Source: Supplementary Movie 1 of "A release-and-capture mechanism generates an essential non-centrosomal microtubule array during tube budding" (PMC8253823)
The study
The authors study how microtubules are organised in the salivary gland placode of the Drosophila embryo, a patch of epithelial cells on the ventral surface that constrict apically and bud inwards to form a tube. They examine centrosome components and proteins that sever microtubules or bind their minus ends.

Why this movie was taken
It is a live assay of microtubule growth around centrosomes in placodal cells of an otherwise unperturbed embryo expressing EB1-GFP and Cnn-RFP. EB1-GFP (green) labels growing microtubule plus ends, seen as moving comets. Cnn-RFP (magenta) labels Centrosomin, a component of the pericentriolar material, and indicates centrosome positions. Three panels, left to right: composite, EB1 alone, Cnn alone; overlap in the composite looks white. Confocal z-stacks (63x objective) were taken 0.55 s apart; the printed clock runs from 0.00 to 15.95 s. Cell outlines are not labelled. No scale bar is shown; the exact embryonic stage is not stated.

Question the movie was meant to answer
Where do EB1 comets appear, and how do they move relative to the Cnn-labelled centrosomes?

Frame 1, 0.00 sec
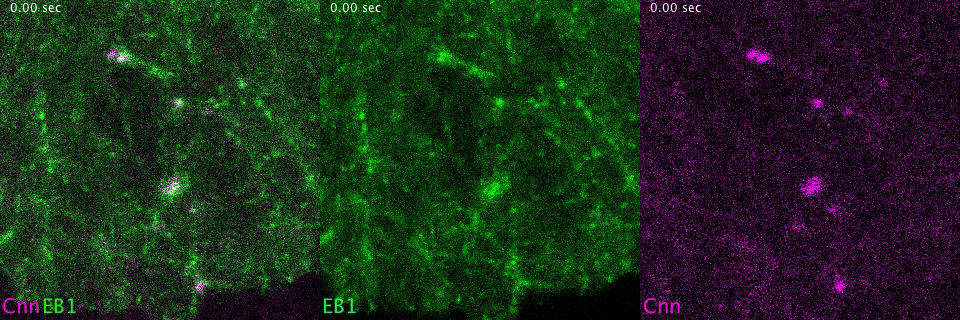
Placodal cells are polarised epithelial cells that shrink their apical surfaces and bend inward to make the salivary gland tube. Earlier work showed that they rearrange their microtubules as they do so, forming longitudinal bundles with minus ends apical, and that this network supports the apical actomyosin driving constriction. Centrosomes could supply these microtubules: γ-tubulin complexes in the pericentriolar material, which Cnn scaffolds, can nucleate filaments. Minus ends may then stay anchored there, or be released by severing and held elsewhere by minus-end binders. EB1 binds only transiently to the growing plus-end cap, so its comets report polymerisation, and their direction gives microtubule polarity.

At this moment several centrosomes carry Cnn at differing intensities, including a close pair that may be one cell's two centrosomes. EB1 is concentrated at the brighter Cnn foci, consistent with many young plus ends crowded there, though EB1 could also bind centrosomal material directly. From the pair, an EB1-rich streak extends away, probably several plus ends along a shared track. Other EB1 puncta lie far from any visible Cnn, some in rows that may follow cell borders or bundles; their microtubules could have grown from centrosomes or begun elsewhere. One time point cannot reveal direction, so the centrosomes' role as sources remains to be tested.

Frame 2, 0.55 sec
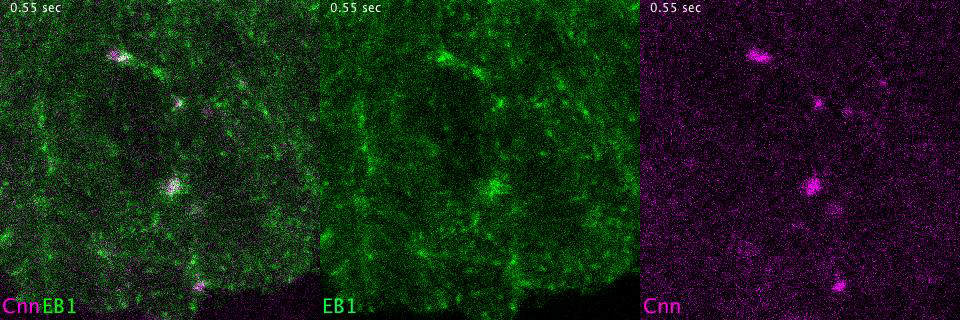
Microtubule plus ends keep polymerising around centrosomes that stay in place. All the main Cnn foci hold their positions, so they can serve as fixed references for comet movement. Beside the close Cnn pair, the EB1 streak is now patchier, with a distinct spot partway along it and a fainter link back to the pair. Several plus ends sharing one track, each gaining and losing EB1 as its cap turns over, would look like this. At the large central centrosome, EB1 remains concentrated but its outline has changed, perhaps as new ends emerge, though noise could contribute.

The row of EB1 puncta far from any bright Cnn persists along the same line, with some spots fading and others nearly unmoved. EB1 plus ends in many cells advance at a few tenths of a micrometre per second, so one interval should give only a small step. Outward growth from centrosomes is therefore plausible but not yet shown.

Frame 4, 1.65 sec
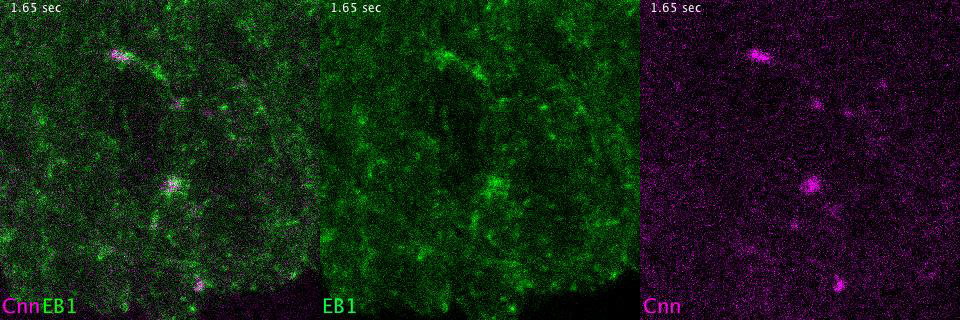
Microtubule ends keep turning over while the centrosomes stay put, and the first hint of outward growth appears beside the close Cnn pair. There, the EB1 streak stays attached, and its far end now reaches slightly further toward the neighbouring small centrosome. A plus end advancing away from the pair would do this, but the step is small and needs to continue before it sets polarity. The central centrosome keeps its EB1 cluster throughout, as expected if new ends replace those that leave.

The row far from bright Cnn has broken into separated spots, probably as individual caps lost EB1 or grew out of the plane, although bleaching of the whole field by about a fifth exaggerates the loss. Other distant puncta barely move, which could mean paused ends or growth along the apical-basal axis. Near the central centrosome, an elongated EB1 spot lies beside a weak Cnn focus that has become clearer, so some apparently acentrosomal ends may sit near dim centrosomes. The small centrosome loses more than half of its EB1, far more than bleaching explains, while its Cnn falls by about a quarter. Its remaining EB1 shifts to the side away from the pair, so ends may be growing off it, although a focus shift could contribute.

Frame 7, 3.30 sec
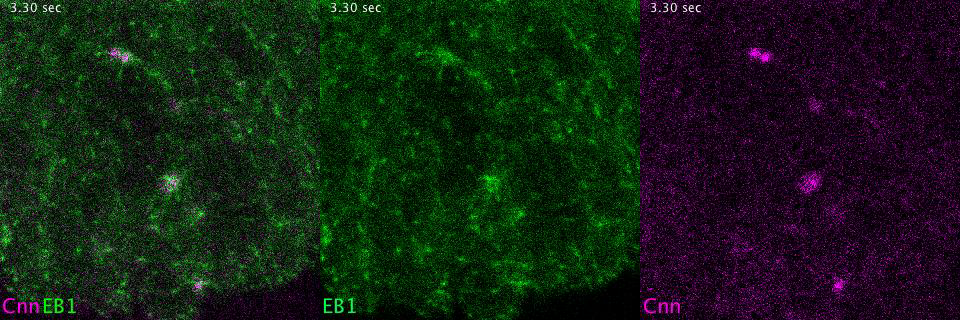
The brightest centrosomes now look more like radial sources of growing microtubules. Beside the close Cnn pair, the far end of the EB1 streak keeps shifting away and then dims, as expected of plus ends growing outward from the pair and then losing their caps or leaving the plane. A separate comet leaves the pair on another side: it begins as a short EB1 spike about 2.2 s into the movie, detaches, and enters the EB1-poor cytoplasm. The EB1 cluster at the central centrosome has a spiky edge. Small asters would look like this, which makes direct EB1 binding to pericentriolar material a less complete explanation. The Cnn pair resolves into two foci, supporting two adjacent centrosomes.

Not every Cnn focus behaves alike. The small neighbouring centrosome is left with weak Cnn and about a quarter of its starting EB1, while an EB1 streak lengthens from it on the side away from the pair. Departing ends that are not quickly replaced would explain this better than a focus shift alone. A different faint focus beside the central centrosome gains EB1 that begins to draw out to one side, perhaps a new round of growth. Distant puncta still turn over without traceable origins.

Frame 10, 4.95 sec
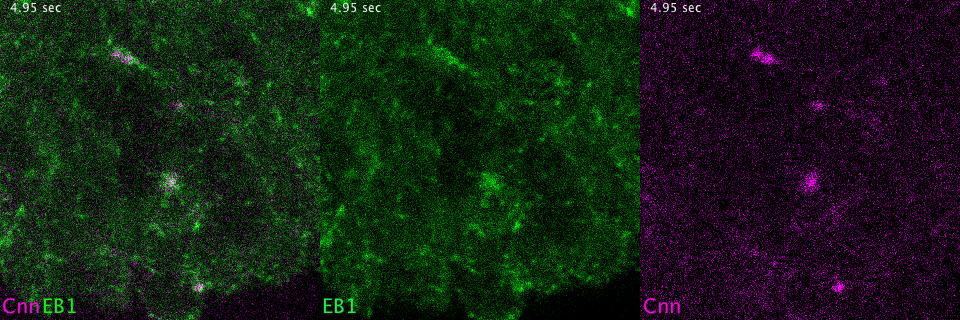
The close centrosome pair appears to be sending out a second round of microtubule growth along a preferred track. The far part of the earlier EB1 streak has faded to a diffuse patch, leaving EB1 compact around the pair before a fresh streak extends from it in much the same direction. New plus ends following older microtubules, or a bias in where nucleation complexes sit, could both explain this repeat. On its other side, the comet that left the pair earlier has not simply faded: it keeps moving away through the EB1-poor cytoplasm, so outward growth from the pair can now be followed directly.

A faint Cnn focus beside the central centrosome behaves in the same way. EB1 gathered on it stretches out and moves away as a comet, while the focus stays put, so even a dim centrosome may be a source. The central centrosome keeps its EB1 cluster while the projections around it change, consistent with continued replacement of young ends. The small neighbouring centrosome recovers a compact Cnn focus but still has little EB1, strengthening the case that Cnn alone does not predict growth activity. Elongated comets at the far side of the field still have no visible source.

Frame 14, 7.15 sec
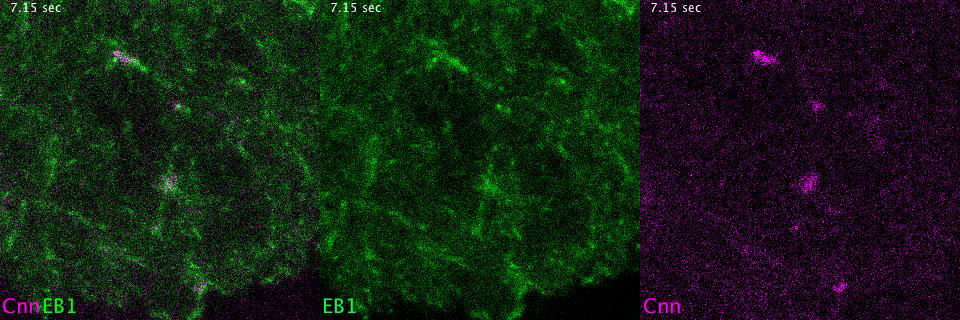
Microtubules now grow in longer linear arrays, both at centrosomes and away from bright ones. The central centrosome extends a straight EB1 track that lengthens and persists, best explained by several plus ends sharing a bundle, and a thinner projection on the opposite side. The far end of the first track meets a dim but recurring Cnn focus, however, so growth could come from either side. The close centrosome pair keeps lengthening the same streak, and a faint line briefly reaches toward the small neighbouring centrosome.

That neighbour regains EB1, with a short streak on its side away from the pair. Its growth may be intermittent, or comets from the pair may be passing it.

The clearest single comet is the one that left the faint Cnn focus beside the central centrosome: it keeps moving away in a nearly straight line, and little EB1 remains behind at the focus. Far from bright Cnn, one EB1 tip advances and leaves a line of EB1 behind it, while at the far side of the field an elongated comet moves steadily along an oblique line, away from the tissue edge. Neither has a visible centrosome at its start, consistent with growth from released or non-centrosomal microtubules, although a source outside the imaged plane or a centrosome with little Cnn remains possible.

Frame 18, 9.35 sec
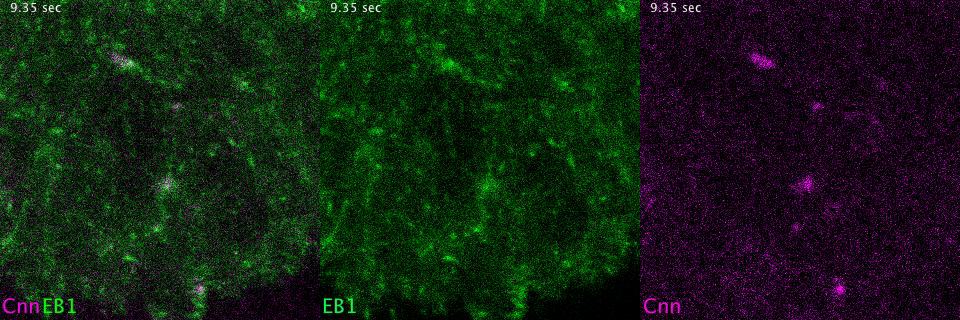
Microtubule growth around the central centrosome is reorganising into a chain that passes through the nearby dim Cnn focus. The straight EB1 track loses its continuity, yet an EB1 spot stays at that focus, elongates toward the central centrosome and briefly splits in two, with the second spot on the centrosome's side. By the end a faint curved link joins the two foci, and further EB1 spots trail off beyond the dim one. The lingering signal suggests a small centrosome or Cnn-containing fragment, and the split hints that ends grow from it toward the central centrosome, although growth the other way is not excluded.

The close pair keeps EB1 on its usual side, and the leading spot of that streak creeps further from it, with a faint trail beyond. Its other comet continues across the EB1-poor cytoplasm. The small neighbouring centrosome loses EB1 again while keeping some Cnn, supporting intermittent activity or arrivals. The centrosome at the tissue edge holds its Cnn and carries EB1-rich arms along the adjoining borders, so it too may be a source.

Far from bright Cnn, the long EB1 lines fade within about a second, and one shortens to a bright, nearly stationary streak, so not every elongated EB1 signal reports steady in-plane growth. On the oblique line at the far side, though, a second comet follows the first in the same direction, which sets the polarity of at least those microtubules.

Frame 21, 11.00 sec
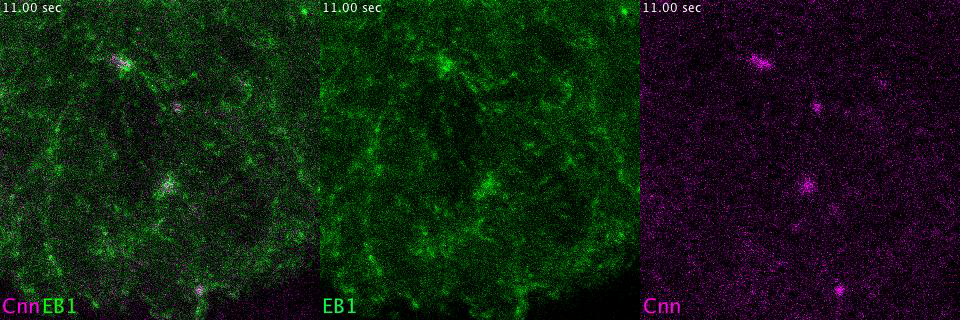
The close centrosome pair now feeds two diverging paths of microtubule growth on its favoured side. Its EB1 streak opens into two arms, one angled toward the small neighbouring centrosome and the other running more sideways. The bright tip of the steeper arm is the leading spot of the earlier streak, which has kept moving away from the pair, and EB1 remains compact at the pair as a slight gap opens behind it. This is what plus ends moving outward would leave, with new ones continuing to form at the centrosome. The small neighbour has Cnn but little EB1 as this arm approaches, which favours comets arriving from the pair over growth from the neighbour. More short comets are scattered through the EB1-poor cytoplasm on the pair's other side.

The central centrosome changes the direction of its short projections and ends with its EB1 cluster drawn out on one side. The chain through the dim Cnn focus breaks up, leaving EB1 there with short arms in three directions, like a very small aster. Its Cnn is faint, so whether it is a stable source remains uncertain.

Far from bright Cnn, scattered EB1 resolves into a line of spots, but the uppermost spot barely advances. These ends probably share a bundle or cell border; their origin and polarity remain unclear.

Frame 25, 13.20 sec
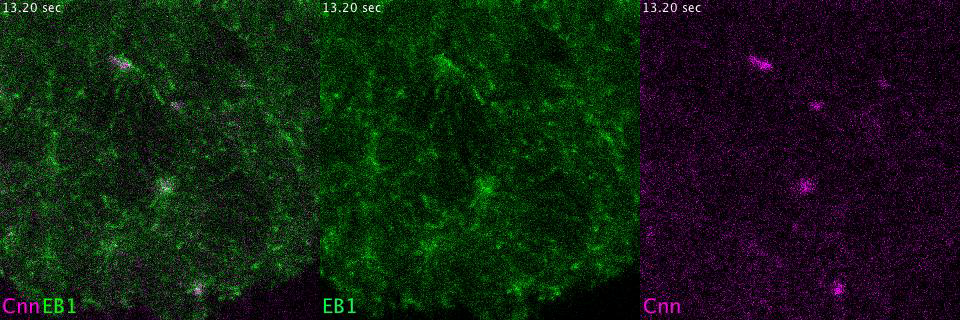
The close centrosome pair keeps sending growing microtubule ends toward its small neighbour and into the cytoplasm on another side. Along the favoured path, EB1 first forms a nearly continuous line from the pair, then resolves into short, roughly parallel comets near the neighbour, with weaker signal behind them. The nearer of these is the tip that has been advancing from the pair, and the other moves on an adjacent track, so both fit outward growth. The neighbour's Cnn focus still lacks a strong EB1 cluster, again favouring the pair as the source. Several thin streaks fan from the pair into the EB1-poor area beside it, where earlier comets had already moved outward, making it look more like a small, lopsided aster.

The central centrosome gathers EB1 back into a compact cluster with a new short projection, consistent with renewed local growth.

Far from bright Cnn, the row of spots merges into a streak, breaks up and re-forms in the same place. Successive ends probably reuse a stable bundle or cell border, but no net movement reveals their polarity. Another oblique EB1 line appears at the opposite side, also without a bright centrosome at either end, while the comet on the nearby oblique line keeps moving away from the tissue edge.

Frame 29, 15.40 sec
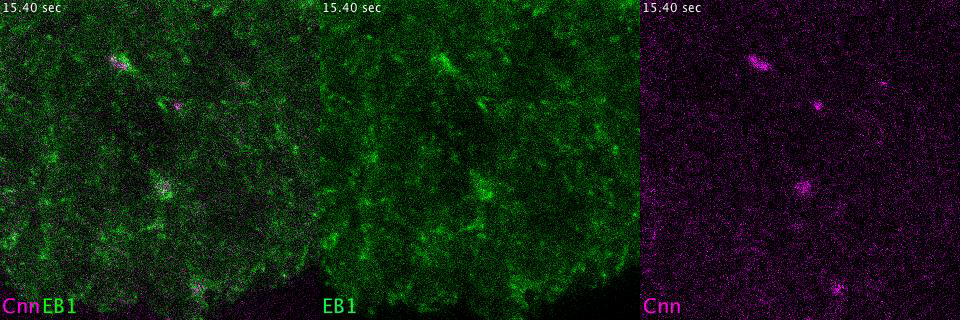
The close centrosome pair's leading comet reaches the flank of the small neighbour. Of the two earlier parallel comets, the one on the adjacent track fades, but the other persists and keeps moving away from the pair until it lies beside the neighbour's Cnn focus, not on it, which again fits a plus end arriving from the pair and passing by. Meanwhile a thin EB1 line appears between the pair and this comet, and EB1 stays concentrated at the pair, so younger ends probably follow along the same path. Older microtubules may guide them. Another comet crosses the EB1-poor cytoplasm, also moving away from the pair.

The central centrosome loosens from a compact EB1 cluster into a broader one with a projection on a new side, so its growth direction keeps varying while its Cnn stays put.

Far from bright Cnn, the streak in the long row resolves into two spots that brighten and fade almost in place. Paused ends, or growth along the apical-basal axis, explain this better than steady in-plane growth. The oblique line opposite breaks up, leaving its origin unresolved.

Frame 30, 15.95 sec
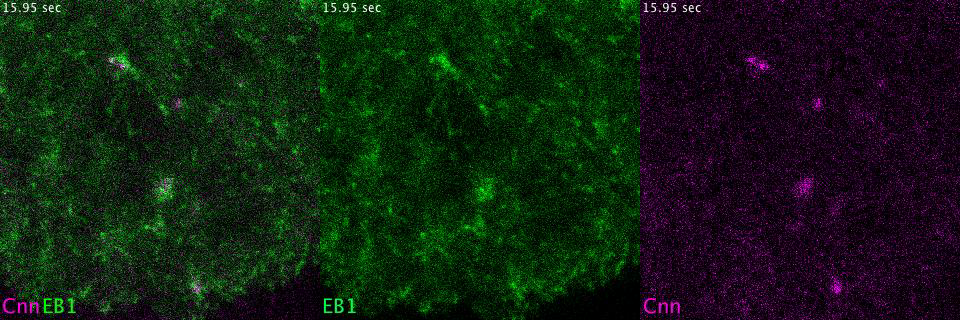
The close centrosome pair ends the movie as a lopsided aster. Its EB1 streak again extends toward the small neighbouring centrosome, and the leading comet sits slightly further from the pair, passing beside the neighbour's Cnn focus. That step is small, but it continues the outward movement that brought the comet there. Thin EB1 streaks also persist in the EB1-poor cytoplasm beside the pair, where earlier comets moved outward too, so this second fan reflects repeated growth rather than chance noise.

The central centrosome draws its EB1 back into a compact cluster over Cnn that has barely moved, consistent with continuing turnover of young ends. EB1 is also bright again at the dim Cnn focus nearby. The two spots in the distant row dissolve into diffuse signal, so their polarity stays unknown.

Overall, the movie supports some Cnn-positive centrosomes as active, unequal sources of microtubules, with individual comets followed outward from the pair and from a faint Cnn focus. Many other comets have no visible centrosome at their start. It cannot show whether those microtubules were released from centrosomes, nucleated elsewhere, or grown from centrosomes carrying too little Cnn to see.

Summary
Placodal cells need microtubules to support apical constriction and tube formation. Here, centrosomes hold nearly fixed positions while the EB1-marked ends around them turn over within seconds. At 0.00 s EB1 is concentrated at the brighter Cnn foci, and a streak leaves the close centrosome pair. That streak shifts outward and fades by about 4.4 s, as the small neighbour sends a streak of its own away from the pair (1.65–3.30 s). The pair then sends a second streak along much the same path. Its leading comet moves outward from about 7 s and lies beside the small neighbour by 15.40–15.95 s. From about 2.2 s the pair also sends comets into EB1-poor cytoplasm on another side, building a lopsided aster. A faint Cnn focus beside the central centrosome releases a comet that moves away until about 8.8 s. The central centrosome keeps its EB1 cluster while its projections change direction. Far from bright Cnn, linear EB1 arrays form and fade, most clearly around 7.15 s. Repeated local growth from several centrosomes explains this best, with other microtubules growing from sources the movie does not show.

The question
The movie answers this largely for some centrosomes. Comets appear both around Cnn-labelled centrosomes and far from them. Where comets can be followed near the pair, they move away from it: one from 2.2 to about 9.4 s, covering more than half of the pair-to-neighbour distance, and the leading comet of the favoured track from about 7 to 15.95 s, covering about half. The comet from the faint Cnn focus also moves outward. The edge centrosome carries persistent EB1 arms, with a net outward bias. The central centrosome has radiating EB1 (3.30 and 7.15 s), but its direction of growth is less certain, and EB1 between it and the dim focus beyond may come from either. Away from bright Cnn, one tip advances leading up to 7.15 s, and two comets follow each other along an oblique line (about 3–14 s), with no visible centrosome at their starts; many puncta barely move. Sources outside the imaged volume, or centrosomes with little Cnn, cannot be excluded. The movie cannot distinguish released microtubules from ones nucleated elsewhere.

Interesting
The pair favours one path in at least two rounds, the first before 4.4 s and the second after it. Older microtubules may guide new ones, or nucleation may be polarised. I am fairly confident of the repeat, less of the cause. Imaging EB1 with a microtubule lattice marker, then cutting the track by laser, would test guidance.

Cnn does not predict EB1 activity. The small neighbour has strong EB1 at 0.00 s, loses most of it as a streak grows away, and later often has little despite recovering Cnn (4.40 s), while a much fainter focus releases a clear comet. Its nucleation may be intermittent. Confidence is moderate, because focus shifts contribute. Imaging γ-tubulin with EB1 in faster volumes, or ablating single centrosomes, could test this.

The distant row of EB1 re-forms in the same place with little net movement (0.00, 7.15 and 13.20 s). It may mark a stable bundle or a cell border where microtubules run apical-basally. Confidence is low, as outlines are unlabelled. A membrane marker, side-view imaging and Patronin labelling could show position and minus ends.

